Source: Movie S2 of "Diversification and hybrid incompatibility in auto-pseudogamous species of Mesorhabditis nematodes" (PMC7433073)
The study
The authors collected Mesorhabditis strains from soil and rotting vegetation, compared how they reproduce, and crossed strains with each other. In some species, females need sperm to activate their eggs, but the sperm DNA may or may not be used by the embryo. Eggs that use it are called amphimictic; eggs that develop from the maternal genome alone are called gynogenetic.

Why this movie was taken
It is a reference recording of an unmanipulated wild-type embryo from a within-strain mating, Mesorhabditis belari strain JU2817, for comparison with other species and with hybrid embryos. One embryo is filmed in a single panel by time-lapse DIC (transmitted light, grey); there is no fluorescent marker, so no colour reports a molecule. The printed clock runs from 0 to 4350 sec, with about 10 s between distinct frames (inferred from the frame count). No scale bar is visible in the frames supplied, and the paper does not state which end of the embryo is anterior.

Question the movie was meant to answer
What happens inside the embryo over this period, how many nuclei can be seen and where do they appear, and does this suggest that the sperm DNA is used?

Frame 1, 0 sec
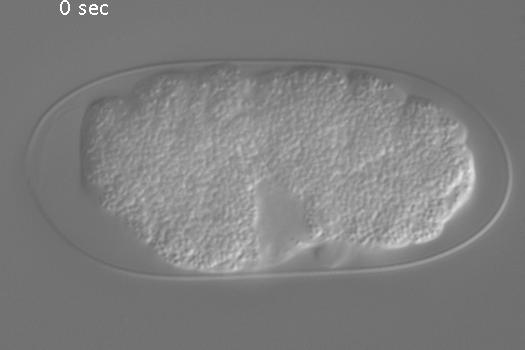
The system is a newly fertilised *Mesorhabditis belari* egg, a single cell packed with yolk granules inside a stiff, transparent shell. In nematodes generally, sperm entry activates the egg, which finishes meiosis and discards surplus maternal chromosomes in polar bodies. The retained maternal chromosomes form a pronucleus. In an amphimictic egg the sperm DNA also decondenses into a pronucleus and the two meet before the first division; in a gynogenetic egg it does not contribute. Other work shows that *M. belari* makes both kinds of egg, so a within-strain mating does not settle the outcome. In DIC, pronuclei show as smooth discs because they exclude granules, so their number and origin are the evidence to follow.

The embryo is still one undivided cell, with no clear round pronucleus in this plane. Its surface is lobed and indented, which suggests that the actomyosin cortex is already contracting, as it does around the end of meiosis in *C. elegans*. A granule-free wedge reaches inward from one long side, either clear cytoplasm, perhaps around the maternal chromosomes, or a deep surface fold. The small rounded body just outside it is probably a polar body. Neither the sperm's contribution nor the anterior end can be identified yet.

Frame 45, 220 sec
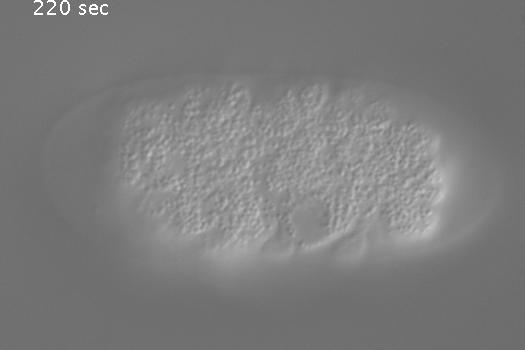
The maternal chromosomes have probably now been enclosed in a pronucleus. The clear wedge rounds up by 80 sec, and at 220 sec a smooth, granule-free disc lies just beneath the same long side. This makes clear cytoplasm or a forming nucleus a better reading of the wedge than a surface fold. The disc lies beside the probable polar body, where a maternal pronucleus would form after meiosis. A second small rounded body shows at the surface on the disc's other flank by 120 sec, and it may be another polar body. That would matter: gynogenetic *M. belari* eggs skip one meiotic division and extrude only one polar body, whereas eggs that use the sperm DNA complete meiosis [PMC10456839]. The focal plane is shifting throughout, so the body may only have come into view, it could be a bleb, and the disc's apparent shrinkage may not be real.

The cortex keeps contracting: notches form and change shape within tens of seconds, most clearly at the end nearer the polar body, probably driven by actomyosin. No second nucleus is visible, but a sperm pronucleus could be small or out of plane, so one disc does not establish gynogenesis.

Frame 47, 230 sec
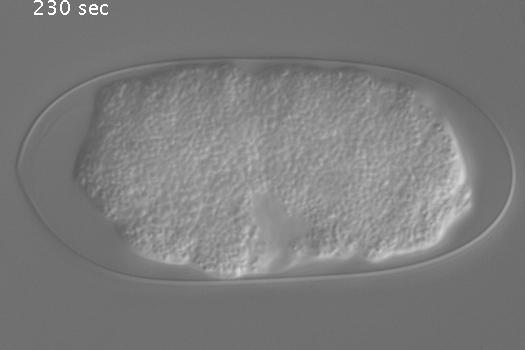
The embryo probably changed little in these ten seconds: the shell outline snaps into focus and the whole interior changes at once, so the focus has moved to a deeper plane, near the middle of the egg. There the one-celled embryo has drawn back from the shell at both ends, leaving fluid-filled space. Its margin is angular with only shallow notches, so the deep lobes at 220 sec were partly a grazing view of a ruffled, probably still contractile, cortex.

The granule-free region is now irregular, running from the same long side into the cytoplasm, instead of a round disc. That weakens my earlier reading of an enclosed maternal pronucleus; yolk-free cytoplasm around the maternal chromosomes, perhaps with a small nucleus inside or out of plane, fits as well. No second smooth disc appears near either end, but a small or still-condensed sperm nucleus could go unseen, so the sperm's contribution stays open.

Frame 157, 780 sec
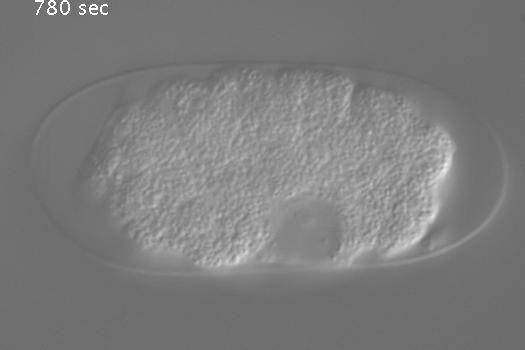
The egg has built a large, smooth nucleus, probably the maternal pronucleus, as its envelope closes around chromatin and imports protein. The irregular clear region becomes a round, granule-free disc by 320 sec, which enlarges modestly to 690 sec and stays close to the same long side. Small spots inside it from 500 sec may be chromatin or nucleolar material. This supports the enclosed pronucleus I doubted at 230 sec. A clear wedge persists on the disc's side toward the egg's middle until 690 sec; it is probably yolk-free cytoplasm, though an overlapped, out-of-focus second nucleus cannot be excluded.

The cortex is still contracting, with notches and bulges reshaping both ends. A probable polar body, distinct by 500 sec, lies outside the embryo and shifts toward the nearer end by 690 sec. By 780 sec the focus has moved, so the disc's smaller outline need not mean shrinkage. Only one nucleus is clear, so sperm DNA use remains unresolved.

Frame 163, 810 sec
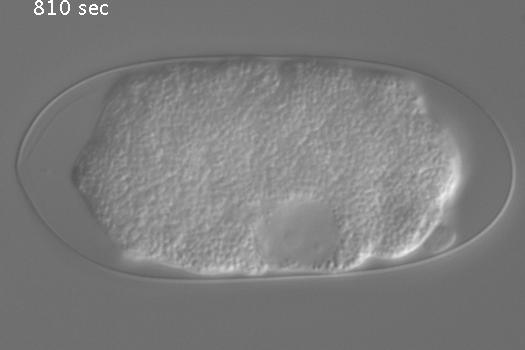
The cortex is actively contracting at the end nearer the polar body. A shallow dip there deepens between 780 and 800 sec into a sharp notch between two rounded lobes, while the focus stays steady, so this is real movement, probably local actomyosin contraction pulling the surface inward. At 810 sec the focus moves to the shell's sharp outline, so the notch's disappearance does not show that the cortex relaxed.

The probable maternal pronucleus stays against the same long side and looks wider again in the new plane, supporting focus as the cause of its smaller outline at 780 sec. A small ring inside it until 800 sec could be a nucleolus or chromatin. The probable polar body is now a distinct rounded body between embryo and shell. The new plane also shows something absent at 230 sec: a darker, finer-grained patch in the cytoplasm just inside the end nearer the polar body. It has no sharp outline, so it could be a second nucleus lying out of focus, a centrosome region or yolk-poor cytoplasm. The maternal pronucleus is still the only clear nucleus, but this patch means that a single outline does not favour gynogenesis.

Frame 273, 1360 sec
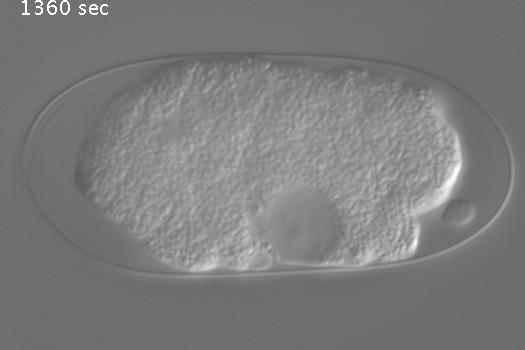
The maternal pronucleus is probably still swelling as it imports protein. From 900 to 1270 sec its smooth disc widens by roughly a tenth, though focus may add to this, and small internal spots, possibly chromatin or nucleolar material, come and go. It has not moved off the long side. A small rounded body at the surface right beside it, clear from 1270 sec, may be a second polar body, lying on the same flank as the one glimpsed by 120 sec. Two polar bodies would support the disc's maternal origin and argue against gynogenesis, because gynogenetic *M. belari* eggs make only one [PMC10456839]. The clear wedge flanking the disc is drawn into a thin line reaching inward until 1270 sec, which looks more like a cytoplasmic seam or fold than a hidden second nucleus.

The cortex still contracts without dividing the cell: an indentation present at 1080 sec is gone by 1180, and another deepens from 1270 to 1360 sec beside the end polar body, now free in the fluid. The opposite end looks smoother at 1360 sec, but one frame cannot establish polarity. The darker, finer-grained patch inside the polar-body end persists through the whole interval, which makes an out-of-focus nucleus more likely than a passing granule pattern. No sperm pronucleus has a clear outline yet, so sperm DNA use remains open.

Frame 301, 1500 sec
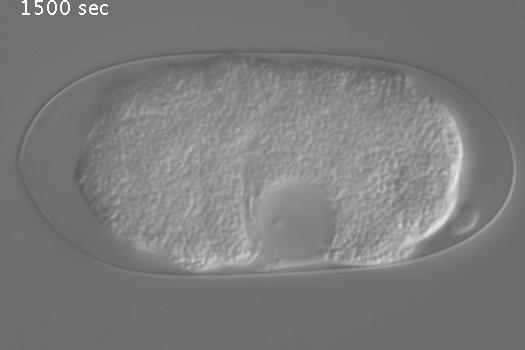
The cortex at the end nearer the polar body is relaxing, so the notch that deepened up to 1360 sec was a transient contraction and not a cleavage furrow. The notch opens quickly, becoming a shallow dent by 1400 sec, and only slight irregularities remain by 1490 sec. The nearly smooth curve at 1500 sec comes with an abrupt focus change, so that last step may be partly the new plane. Local actomyosin tension has probably dropped, letting cytoplasm push the surface back out toward the free polar body. Contraction continues elsewhere: around 1400 to 1430 sec the surface dips beside the pronucleus and draws slightly off the shell, then flattens again. Smoothness at one end is therefore changeable and does not yet mark polarity.

The probable maternal pronucleus keeps its place; its smaller outline before 1500 sec is probably a shallower cut. A small ring inside it persists through most of the interval, making a nucleolus or chromatin mass more likely than debris. A small rounded body at the opposite end at 1460 and 1480 sec lies at the cell's edge; it could be a surface bleb, and it is not clearly a nucleus. The darker patch inside the polar-body end remains in both planes, so a second, out-of-focus nucleus is still possible and sperm DNA use stays open.

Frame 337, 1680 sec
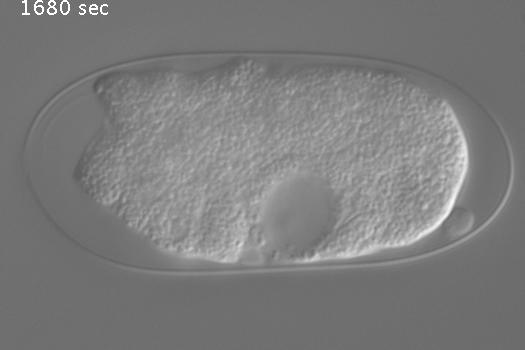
The cortex is becoming unequal, perhaps as the embryo starts to polarise. At the polar-body end the surface rounds out: a step where the cell pulls off the shell shifts toward the pronucleus between 1530 and 1650 sec and is gone by 1680 sec. The opposite end becomes more contracted, with a sharp corner and a hollow beside it that deepens steadily from 1590 sec, and a peak on the far long side. In *C. elegans*, actomyosin flows away from the sperm centrosome, leaving a smooth posterior and a ruffled anterior. The same may be starting here, but earlier smoothness reversed, so it must persist.

The darker, finer-grained patch that has lain inside this end since 810 sec is plainest around 1600 sec and fainter by 1680 sec. Its long persistence fits a nucleus, perhaps with its centrosomes, just out of focus, but it still has no outline. Sperm could supply centrosomes without using its DNA, so polarity would not settle that question. The maternal pronucleus keeps its size; granules now appear between it and the cortex, perhaps a first slight detachment. No second pronucleus is clearly outlined.

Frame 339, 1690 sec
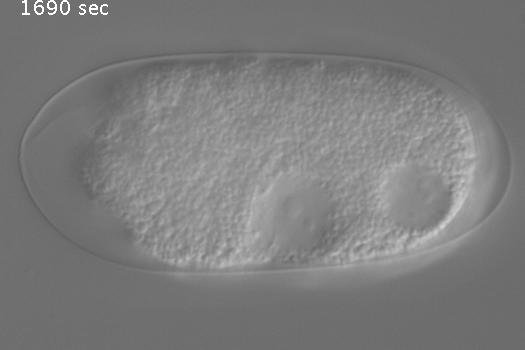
The embryo has a second large nucleus, most likely the sperm pronucleus, lying just under the cortex at the smooth end. A nucleus this size, about four fifths as wide as the maternal pronucleus, cannot form in ten seconds. The focus has shifted, blurring the ruffled end and losing the free polar body, so this nucleus was already present at another depth. It lies where the darker patch has been since 810 sec, so that patch was probably its out-of-focus image.

Its size and granule-free interior imply that its chromatin has decondensed and its envelope has imported protein, as expected if sperm DNA is to be used. In gynogenetic *M. belari* eggs the sperm DNA instead stays condensed [PMC10456839]. Small spots inside both nuclei are probably nucleoli or chromatin. A nucleus beside the smooth cortex also fits a sperm-derived posterior, as in *C. elegans*, though polarity is still provisional. A second maternal nucleus left by failed polar-body extrusion is less likely but possible; whether the two nuclei meet and share a spindle will be the stronger test.

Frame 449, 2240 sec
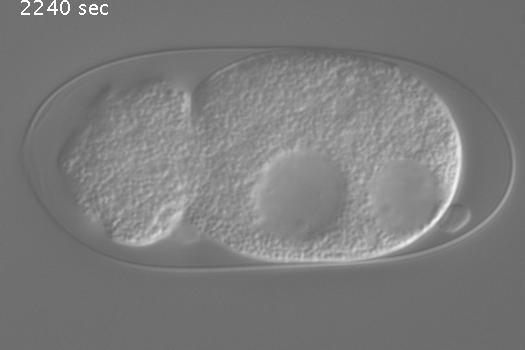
The embryo has polarised, and a pseudocleavage furrow now constricts it. The smooth cortex, which had to persist to mean anything, expands from the end beside the sperm pronucleus. Its boundary becomes an indentation on both long sides by 1960 sec, moves toward the ruffled end and deepens into a neck by 2240 sec. Actomyosin is probably flowing away from the sperm centrosome, as in *C. elegans*, making the smooth end the likely posterior. This is not cytokinesis: both intact nuclei lie on the posterior side and there is no spindle.

The maternal pronucleus enlarges and leaves the cortex, with granules filling in behind it. It first drifts anteriorly until about 2060 sec, perhaps dragged by cortical flow, then reverses toward the sperm pronucleus, which shifts inward only slightly. By 2240 sec a narrow strip of granules separates them. Microtubules from sperm centrosomes probably draw them together, although posterior cytoplasmic flow could contribute. This strengthens the case for sperm DNA use, but they have not met.

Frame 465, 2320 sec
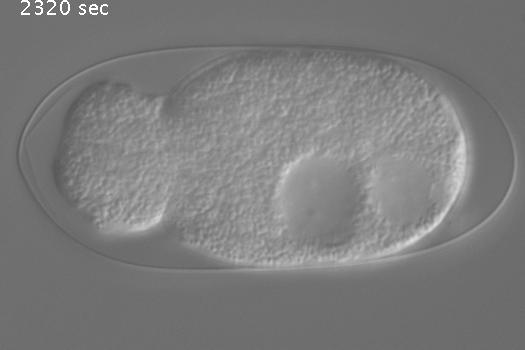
The pronuclei are converging almost entirely through migration of the maternal one. It continues toward the likely posterior while the sperm pronucleus barely moves, and the granule strip between them thins steadily to a sliver by 2320 sec. Dynein pulling along microtubules from the sperm centrosomes probably drives this, as in *C. elegans*, though neither asters nor motors are visible. Both nuclei keep smooth outlines, so they have not yet clearly met or entered mitosis.

The smooth cortex is still gaining ground: the pseudocleavage furrow shifts further anteriorly, so the ruffled anterior lobe becomes smaller. The cleft opens from a narrow slit to a broader notch by 2300 sec, but the neck beneath it stays close to 60% of the cell's greatest width, so the constriction moves without relaxing. The focus change at 2320 sec makes the final depth unreliable. A small, clear rounded body sits in the furrow on the pronuclear side, most distinct at 2280 to 2300 sec. It could be the probable second polar body carried there by cortical flow, or simply a bleb.

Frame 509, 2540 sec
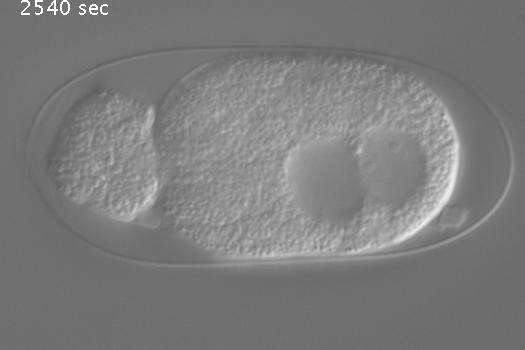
The pronuclei have met in the posterior half, the outcome expected if the sperm DNA is to be used. The granule strip between them breaks up from about 2430 sec, and by 2500 to 2540 sec they press together along a flattened border. Both outlines persist, so the envelopes are probably intact and the genomes still separate; a shared spindle remains the decisive test. Small rings or spots in the sperm pronucleus may be nucleoli or condensing chromatin.

Both pronuclei shift from the long side toward the cell's midline, the sperm one further after 2460 sec, tilting the pair. This may be early centration, driven in *C. elegans* by dynein pulling on astral microtubules, though focus could contribute.

The pseudocleavage furrow keeps tightening: the neck narrows from somewhat under half to about a third or less of the cell's greatest width, sharply separating a smaller anterior lobe whose tip keeps changing shape. Actomyosin contraction at the boundary is therefore probably still strong as the pronuclei meet. The small rounded body outside the posterior end, distinct from 2430 sec, is probably the free polar body returning to focus.

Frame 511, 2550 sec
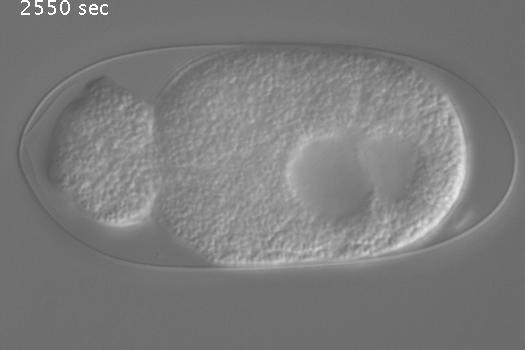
The embryo probably changed little in these ten seconds: the shell outline sharpens, the posterior polar body blurs and the whole interior shifts at once, so the focus has moved to another depth. The pronuclei still touch in this plane too, with a thin slanting border between them, so their contact is not just overlap at one level and the genomes probably remain in separate envelopes. The sperm pronucleus now looks narrower and wedge-shaped, most likely because it is cut off-centre, so this does not show shrinkage or envelope breakdown.

A small smooth gap sits where the two nuclei meet on the side facing the cell's interior, and a faint streak runs from there through the granules. In *C. elegans* the centrosomes lie at this junction, so it could be an aster pushing granules aside, but one frame cannot show that.

The pseudocleavage constriction persists, and granular cytoplasm seems to continue across the neck, consistent with one undivided cell.

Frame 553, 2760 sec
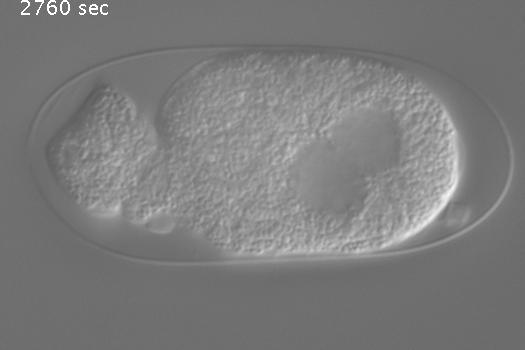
The joined pronuclei are rotating as a unit, probably to bring the centrosomes toward the embryo's long axis. The sperm pronucleus swings from behind the maternal one toward the opposite long side, while the maternal pronucleus barely moves, so their shared border turns from crosswise to oblique by 2720 sec. In *C. elegans*, centrosomes lie at this border and cortical dynein pulling on astral microtubules turns the complex before spindle assembly. The pair has hardly centred, remaining in the posterior half.

Both pronuclei are similarly large through 2720 sec, confirming that the sperm nucleus's narrow profile at 2550 sec was an off-centre view. By 2760 sec their border is nearly invisible and their outlines are rougher. Envelope breakdown may be starting, but the focus has also changed, so later frames must decide.

The pseudocleavage furrow is relaxing on one long side, where the notch fills and small blebs appear, while it stays deep on the other. Granular cytoplasm now clearly crosses the broader neck, confirming that the cell has not divided.

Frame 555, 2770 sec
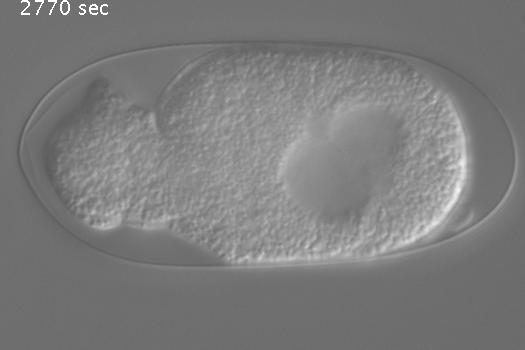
The embryo probably changed little in these ten seconds: the shell sharpens and the posterior polar body blurs, so the focus has moved to another depth. There, both pronuclei again have smooth, rounded outlines, which weakens my suggestion at 2760 sec that envelope breakdown was starting; the rough outlines were probably a focus effect. Only a trace of the border between them shows, but the notch on the anterior-facing side still marks two lobes, so the nuclei have probably not merged.

A small granule-poor patch sits in that notch, and the opposite notch also looks smoother and shallower than before. These are the two places where centrosomes would lie in *C. elegans*, so the patches could be centrosome regions excluding yolk granules, although an out-of-focus nuclear edge could look the same.

The pseudocleavage constriction persists, deeper on one long side, with granular cytoplasm crossing a broad neck. Sperm DNA use remains likely, pending a shared spindle.

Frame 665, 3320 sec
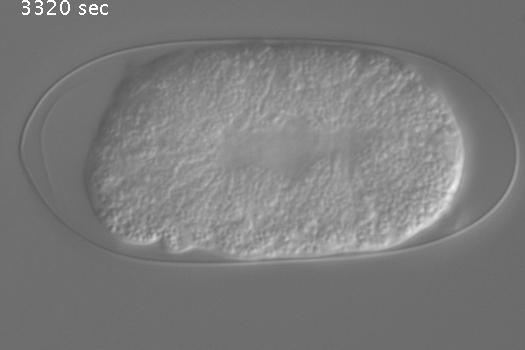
The embryo has entered mitosis and built one spindle from the joined pronuclei, the decisive test I was waiting for. The pair first finishes turning: by about 2850 sec the two pronuclei lie side by side and their border runs along the long axis, placing its ends, where the centrosomes probably sit, toward the two poles. The border is still distinct at 2870 sec, then the outlines roughen and it is gone by about 2920 sec, so the envelopes probably broke down then and let the two chromosome sets mix, although a focus change at 2910 to 2920 sec blurs the exact moment. By 2960 to 3040 sec the clear area tapers along the long axis as the spindle forms, and by 3320 sec a granule-free region lies at each end, probably the centrosomes, with granules lined up radially as astral microtubules would arrange them. Chromosomes are not resolved, but a single bipolar spindle after two decondensed pronuclei met strongly supports sperm DNA use (amphimixis).

The complex also moves from the posterior half to near the centre, perhaps pulled by dynein on astral microtubules. The pseudocleavage furrow opens gradually, the neck widening from under half to nearly two thirds of the cell's greatest width by 3030 sec, and the anterior lobe is drawn back into a rounder cell by about 3180 sec, probably as cortical tension evens out. No cleavage furrow is visible yet.

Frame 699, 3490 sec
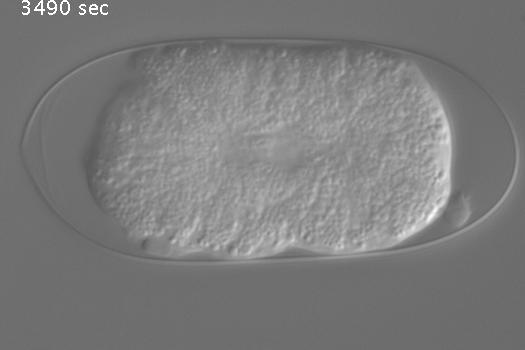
The mitotic spindle holds its place and length along the long axis, so the cell has probably not yet begun anaphase elongation, though chromosomes cannot be seen. The spindle's clear zone, with its granule-poor ends, stays distinct to about 3440 sec, and those ends show no sustained separation. By 3460 to 3490 sec granules close in, leaving a thinner region with fine streaks along the axis. The polar body comes into focus at the same time, so an off-centre view of the same spindle is the likelier cause.

The cortex is active again at both ends. The posterior surface comes to a blunt point in line with the spindle around 3400 sec, then flattens and draws inward, probably through cortical actomyosin contraction. A shallow indentation lies near mid-cell on one long side at 3490 sec, close to the spindle's level, and the opposite side dips slightly at 3460 sec. This may be the start of the cleavage furrow, but earlier notches came and went, so it must deepen. The cell remains undivided.

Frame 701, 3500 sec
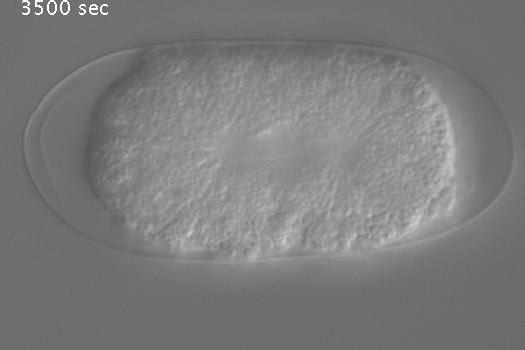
The embryo probably changed little in these ten seconds: the posterior polar body vanishes and the whole interior shifts at once, so the focus has moved to another depth. There the spindle is intact, a broad granule-free band along the long axis with a smooth patch at each end, probably the centrosomes. Granule rows fan out from these patches, as expected if astral microtubules align them. The thinning I described at 3460 to 3490 sec was therefore largely an off-centre view, not evidence of anaphase.

The posterior patch lies somewhat closer to its cortex than the anterior one does. In *C. elegans*, stronger posterior pulling on astral microtubules displaces the spindle this way before an unequal division; the same may be happening here, but one plane cannot establish movement. The mid-cell indentation is not visible at this depth, so it is either shallow or confined to part of the surface, and furrowing remains unproven. The cell is still undivided.

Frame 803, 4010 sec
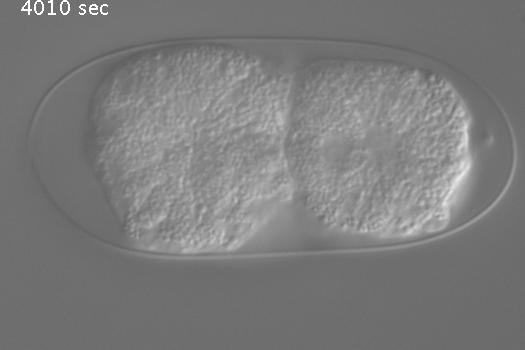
The embryo has completed its first mitosis and divided into a larger anterior and a smaller posterior cell. The spindle elongates between 3580 and 3760 sec as its clear ends move apart, consistent with anaphase, although the chromosomes remain unresolved. A shallow furrow appears on one long side at 3670 sec, cuts in from both by 3760 sec and spans the cell by 3840 sec, probably closed by an actomyosin ring positioned by signals from the spindle. A faint clear band still crosses the new boundary at 3840 to 3920 sec, probably the microtubule midzone. The slightly posterior cut fits the unequal pulling suggested at 3500 sec. The mid-cell dent at 3490 sec was not visible at 3580 sec, so it cannot be counted as furrow onset.

By 4010 sec the posterior cell has a small smooth disc near the boundary, probably a reforming nucleus, with a granule-poor centrosome region behind it. No clear nucleus shows in the anterior cell, probably because of focus. One shared spindle dividing cleanly fits amphimixis.

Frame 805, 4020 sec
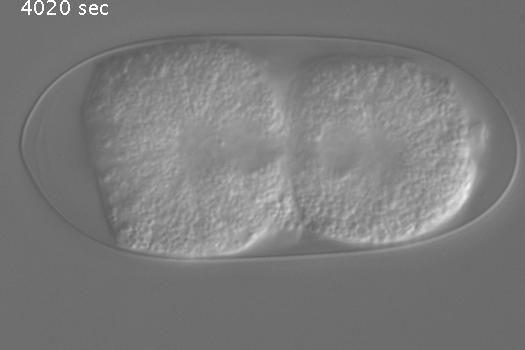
The embryo probably changed little in these ten seconds: the shell sharpens and both cells' interiors shift at once, so the focus has moved to another depth. This plane passes nearer the middle of the anterior cell and shows what 4010 sec missed, a granule-poor zone reaching from near the cell boundary to the cell's centre. Its part beside the boundary is probably a reforming nucleus and the more central part a centrosome region, though their border is indistinct.

The posterior cell mirrors this, with a wider smooth disc near the boundary and a clear patch behind it from which granule rows fan out, as astral microtubules would align them. The disc's larger size is probably a more central cut rather than ten seconds of nuclear growth. This layout fits one set of chromosomes delivered to each daughter by the shared spindle, which agrees with amphimixis, though chromosomes remain unresolved.

The small bleb on the posterior cell at 4010 sec is absent at this depth, so its retraction cannot be inferred.

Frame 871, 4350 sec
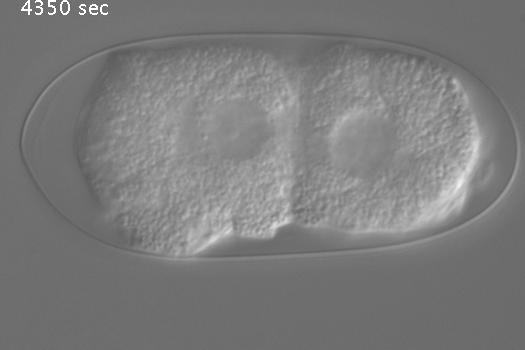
Both daughter cells have left mitosis and rebuilt an interphase nucleus, probably by importing protein as their chromatin decondenses. The posterior nucleus grows from an indistinct disc into a large, sharply rounded one, mostly by 4240 sec. The anterior nucleus is harder to follow: its clear zone stays elongated near the cell boundary until 4270 sec, a round nucleus comes into view at 4280 sec with a focus change, and at 4350 sec, after another, it stands clear of the boundary with a small ring inside that may be a nucleolus. Its slower rounding may therefore be partly a matter of depth.

The posterior centrosome region spreads across the cell's axis by 4130 sec, then granules reclaim most of it. This fits centrosome disassembly and perhaps separation of its centrioles, as in *C. elegans*; a pointed clear corner left on the nucleus may mark one.

The cortex still contracts: the posterior cell's dent at 4240 sec relaxes. A hollow beside the boundary in the anterior cell looks smaller by 4350 sec, but its largest changes come with the focus changes, so refilling is uncertain.

Each cell shows one nucleus and no leftover sperm nucleus. That alone would not exclude gynogenesis, but after two large pronuclei met and formed one spindle, amphimixis is strongly supported, though DNA itself was never labelled.

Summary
The fertilised egg couples a maternal nucleus to sperm-derived structures, using actomyosin to polarise and probably microtubules to move nuclei and build a spindle. The maternal pronucleus becomes a clear disc by 320 sec and enlarges beneath one long side while the cortex contracts. A focus change at 1690 sec reveals a second large nucleus, most likely the sperm pronucleus, near the smoothing cortex of the likely posterior; a darker patch at the same place suggests it was there, out of focus, from about 810 sec. Smooth cortex then expands, and a pseudocleavage furrow forms by 1960 sec. The maternal pronucleus drifts briefly anteriorly, reverses after 2060 sec and meets the sperm pronucleus by 2500 sec. The pair rotates until its border lies along the long axis by about 2850 sec, loses its nuclear outlines around 2880 to 2920 sec, and is replaced by a single long-axis spindle that reaches the cell centre. The spindle elongates from about 3580 to 3760 sec, and cleavage is complete by 3840 sec, producing a modestly larger anterior and a smaller posterior cell. Each has one rebuilt nucleus by 4350 sec.

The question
Two large nuclei are visible before division: one beneath a long side, beside a probable polar body (320 to 1680 sec), and one at the likely posterior end (outlined from 1690 sec). They meet (2500 to 2550 sec), lose their outlines (by about 2920 sec) and give way to one spindle (3140 to 3500 sec). The two daughters then show one nucleus each (4350 sec). This strongly suggests that the sperm DNA is used, so the embryo is probably amphimictic. In gynogenetic *M. belari* eggs the sperm DNA stays condensed; amphimictic eggs are about a tenth of the total and become males [PMC10456839], so this embryo is probably a future male. The movie answers clearly how many nuclei appear and where, but only partly whether the DNA is used: chromosomes are unresolved, and the second nucleus's sperm origin is inferred. When that nucleus formed was not seen, because it was out of focus.

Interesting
First, the maternal pronucleus forms on a long side, and a probable polar body ends up free at the posterior. In *C. elegans*, meiosis usually occurs at the future anterior. Meiosis may therefore not predict the axis here, which sperm position could set instead. I am fairly sure of the nucleus's position, less so of the cause; labelling centrosomes, chromosomes and PAR proteins from fertilisation would test it.

Second, the pseudocleavage furrow is deep and outlasts pronuclear meeting. Its neck is narrowest around 2500 to 2540 sec, just as the pronuclei meet, and reopens gradually to about 3180 sec. In *C. elegans* it recedes rapidly [PMC13630317]. The same study's gynogenetic *M. belari* embryo, with only one visible pronucleus, also keeps a deep furrow until about the time its nuclear outline is lost. A long-lived furrow may therefore be typical of the species and not depend on a large sperm pronucleus. Persistent anterior contractility could explain it; myosin imaging and mild inhibition in both egg types would test it.

Third, two probable polar bodies appear. Gynogenetic *M. belari* eggs have only one meiotic division and one polar body [PMC10456839], so two would independently indicate full meiosis and a haploid maternal genome needing the sperm's. The count is uncertain, since one could be a bleb. DNA staining of these bodies in this kind of embryo would test it.

